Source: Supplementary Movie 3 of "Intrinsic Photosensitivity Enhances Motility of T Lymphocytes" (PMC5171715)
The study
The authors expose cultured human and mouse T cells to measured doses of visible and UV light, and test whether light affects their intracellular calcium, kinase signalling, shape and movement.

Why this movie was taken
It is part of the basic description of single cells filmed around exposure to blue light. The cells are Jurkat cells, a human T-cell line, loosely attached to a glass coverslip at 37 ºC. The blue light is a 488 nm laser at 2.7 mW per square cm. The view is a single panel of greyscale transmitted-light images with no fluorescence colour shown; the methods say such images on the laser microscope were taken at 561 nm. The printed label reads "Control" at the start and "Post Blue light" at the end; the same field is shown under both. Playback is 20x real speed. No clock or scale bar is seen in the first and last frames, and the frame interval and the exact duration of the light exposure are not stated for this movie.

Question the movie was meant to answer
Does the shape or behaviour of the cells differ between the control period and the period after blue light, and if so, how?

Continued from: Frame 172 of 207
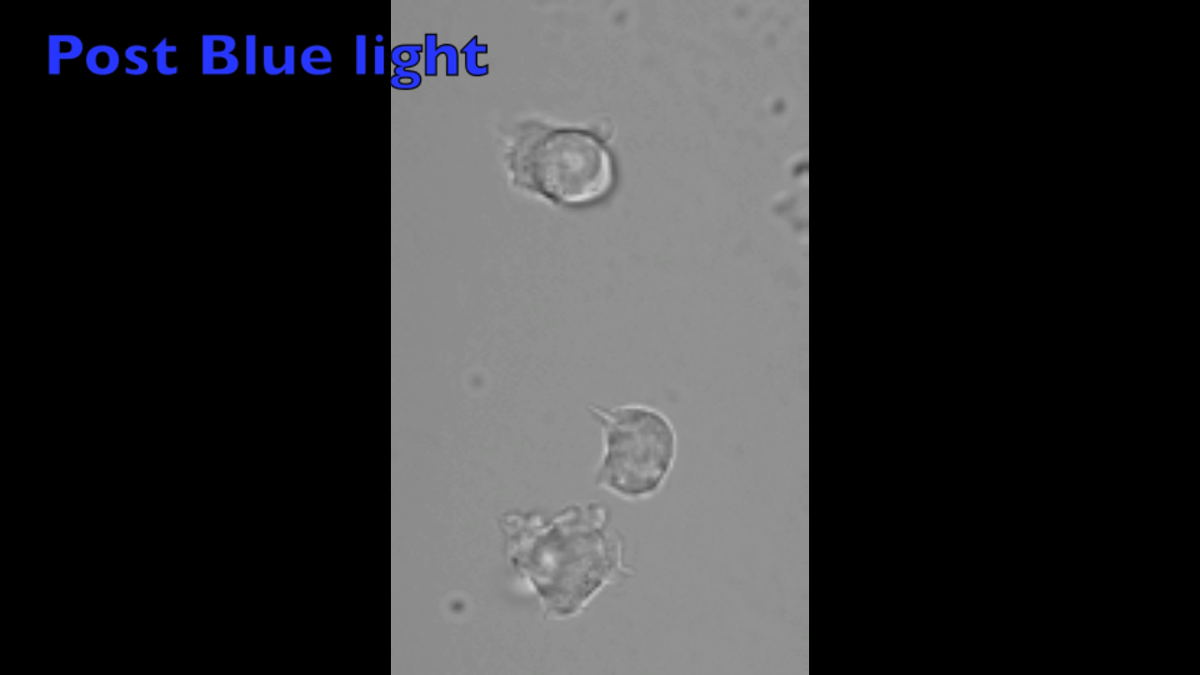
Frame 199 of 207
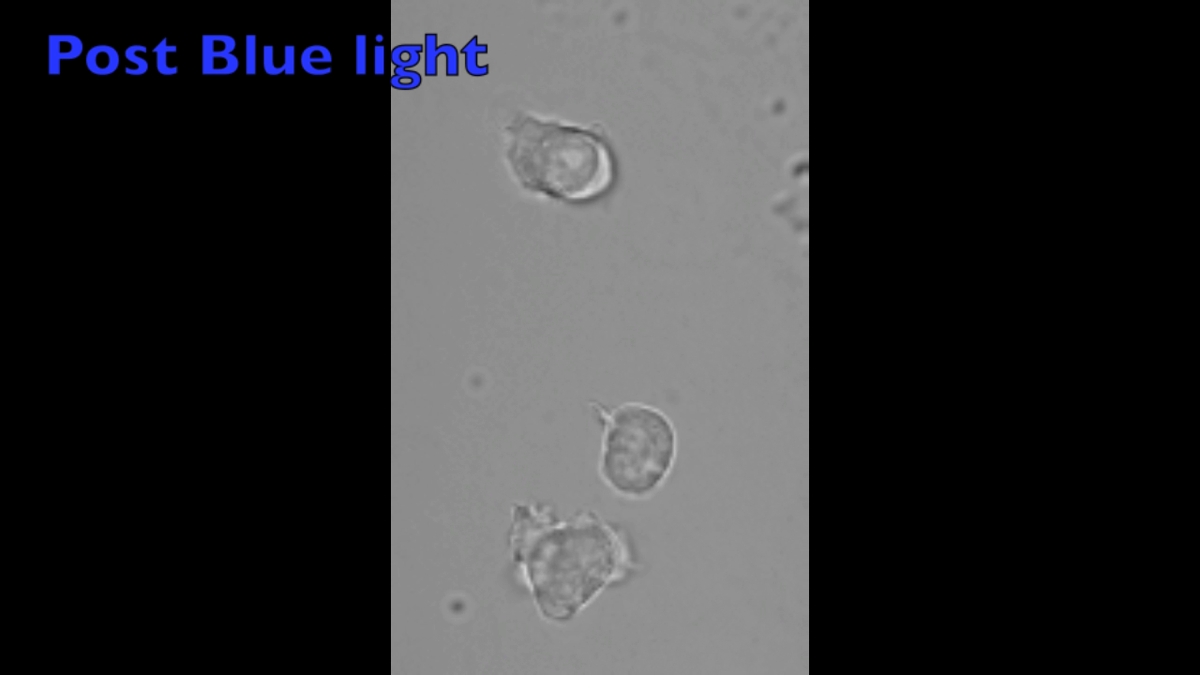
The smaller cell loses its half-moon shape and rounds back toward an oval. Its lower point gradually sinks into the margin and the hollow fills, while the upper spike persists. Losing one of the two points as the hollow disappears fits the idea that they held the bowed edge in place, but resorption of a protrusion alone could look the same.

The isolated cell goes the other way: the boundary between its round body and lamella fades, giving one tapered outline that points away from the other two cells, and its shoulder knob flattens. The side that first protruded toward those cells is now flat, so that early direction was not a lasting attraction. Cytoplasm has probably entered the sheet and thickened it, although tilting could contribute. This resembles early polarisation, still without clear crawling.

The neighbour's knobs shrink, as retracting blebs or ruffles would, and its outer folds gather into a pointed tuft. Its kinked process broadens at the base into a web, perhaps as branched actin fills around the bundle. The second pale bulge dwindles, and the body beneath draws out into a blunt, smooth-sided end, so this cell too becomes tapered. Remodelling therefore continues, unsynchronised between cells, with no return to the control-period shapes.

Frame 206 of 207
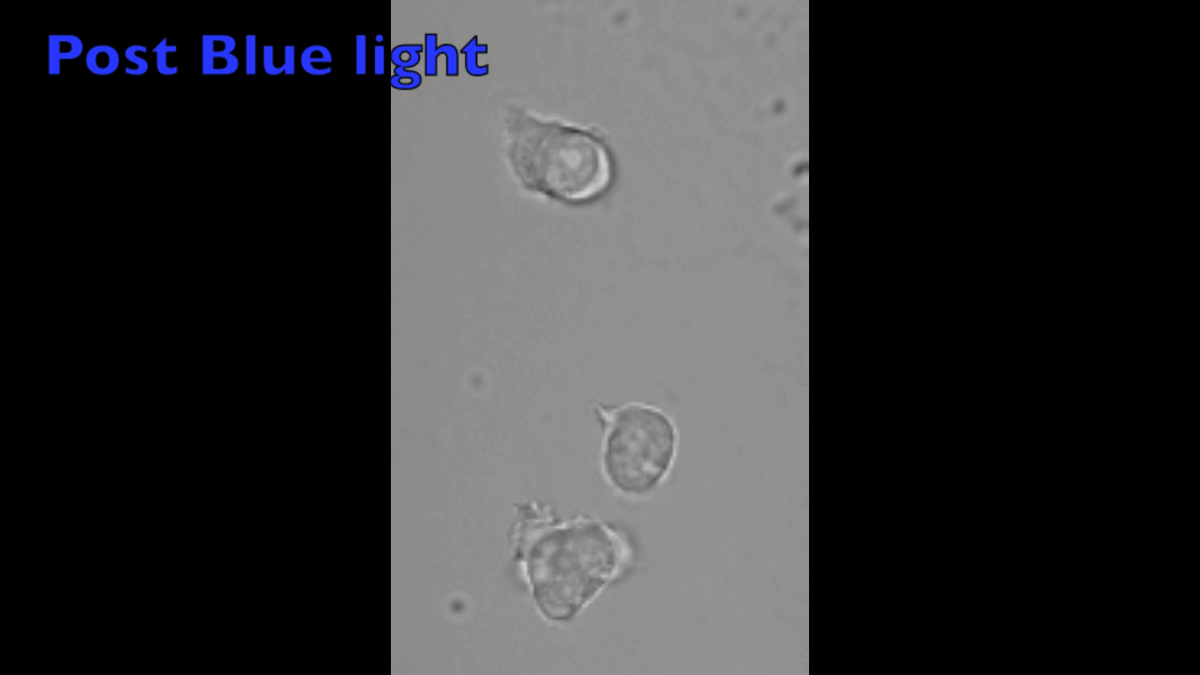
The cells are still trading one protrusion for another as the movie ends, with only small changes over this short interval. The bristly cell's neighbour-side knobs sink further into the margin, and its kinked process loses its thin tip while the web at the base stays as a smooth, rounded swelling. Probably the filament bundle is disassembling or being drawn in; the smooth outline could equally be a bleb or a lobe out of focus, so my suggestion of branched actin filling in is less secure. Its pointed tuft loosens into a ragged frill. The smaller cell completes its oval as its spike shortens slightly and thickens at the base. The isolated cell sharpens one corner of its lamella and keeps its taper.

Across the movie, the two rounder cells go from modest surface turnover to larger sheets and transient polarity after blue light. The bristly cell, already active in control, changes more in kind than in amount, spreading lobes, knobs and bulges and widening its outline by about a fifth. From the first frame after exposure no cell's centre ends more than about a tenth of its diameter away, so none crawls. This fits light-triggered actomyosin signalling, but the movie shows neither signalling nor an unexposed control over the same time.

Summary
Jurkat cells balance a contractile actin-myosin cortex, which rounds them, against actin polymerisation, which pushes membrane outward. Time is given by frame because the interval is not stated. During control (frames 1-43), all three cells stayed nearly round and in place while exchanging spikes, tufts and folds. Blue light fell in an unrecorded gap before frame 44, across which the focal plane also changed. By frame 70 the isolated cell was extending a sheet and its bristly neighbour a flat lobe. By frame 97 the isolated cell had a thin process about 40 per cent of a cell diameter long, and the smaller cell was oval with a membrane web at one end. These structures then turned over. The isolated cell withdrew its process by about frame 172 as a flank lamella grew, and by frames 199-206 it tapered away from the other cells, toward which it had first protruded. The smaller cell rounded, became half-moon shaped at 172 and returned to an oval. The neighbour cycled through ruffles, knobs and two separate pale bulges, widened by about a fifth and ended tapered. Probably branched actin built the sheets, bundled actin the spikes, and cortical contraction the possible blebs; none of these was labelled. No cell crawled: centres ended within about a tenth of a diameter of where they stood at frame 44.

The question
Yes, shape and behaviour differ, most clearly in two of the three cells. Over equal 26-frame stretches the isolated cell changed its outline by 5-9 per cent of its area before light and 10-23 per cent after; the smaller cell by 7-10 and then 11-20 per cent, falling to 6 per cent near the end. The neighbour overlaps, 14-17 before and 14-23 after, and differs mainly in making lobes and bulges instead of spikes. Frames 70, 97, 172 and 206 show this best. The post-light record is about four times longer, but the difference does not rest on that alone, since the isolated cell's sheet appears by frame 70. Nor does it rest on the refocusing in the gap, since focus then stays steady while the sheets grow. The causal question is answered only partly. In the paper's companion calcium movie one cell's calcium signal rises while it is still round and its protrusions follow, an order that fits signalling to actin. But here there are no unexposed cells followed over the same time, the exposure is unseen, and gradual settling on glass, 561 nm light, heating or photodamage cannot be excluded.

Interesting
First, the isolated cell's process shrinks while its flank lamella grows (frames 97-172). Protrusive sites may compete for actin or Rac activity, or inhibit one another through membrane tension, as in neutrophils (PMC4900667). I have moderate confidence in the sequence but low confidence in the mechanism. Image F-actin with a Rac biosensor, inhibit Arp2/3 or formins separately, and measure tension.

Second, the cells polarise without travelling; the smaller cell does so twice (frames 97 and 172), and its interior does not turn to carry the protrusions round. Adhesion may be too weak to turn protrusion into traction. I am confident that crawling is absent, but unsure why. Repeat on ICAM-1, which engages LFA-1, with interference reflection microscopy to show contacts, and compare unexposed cells.

Third, the neighbour makes pale, smooth bulges at two different sites (frames 97 and 172) alongside actin-like ruffles. These could be blebs from raised cortical contraction, or early photodamage. In kidney cells blue light raised hydrogen peroxide at 77 mW per square cm for five minutes (PMC8718804), far brighter than the 2.7 used here, so damage is possible but not implied. My confidence is low because lobes above the focal plane could look similar. Take focal stacks with membrane and F-actin labels, inhibit ROCK or myosin II, and follow viability and oxidants.

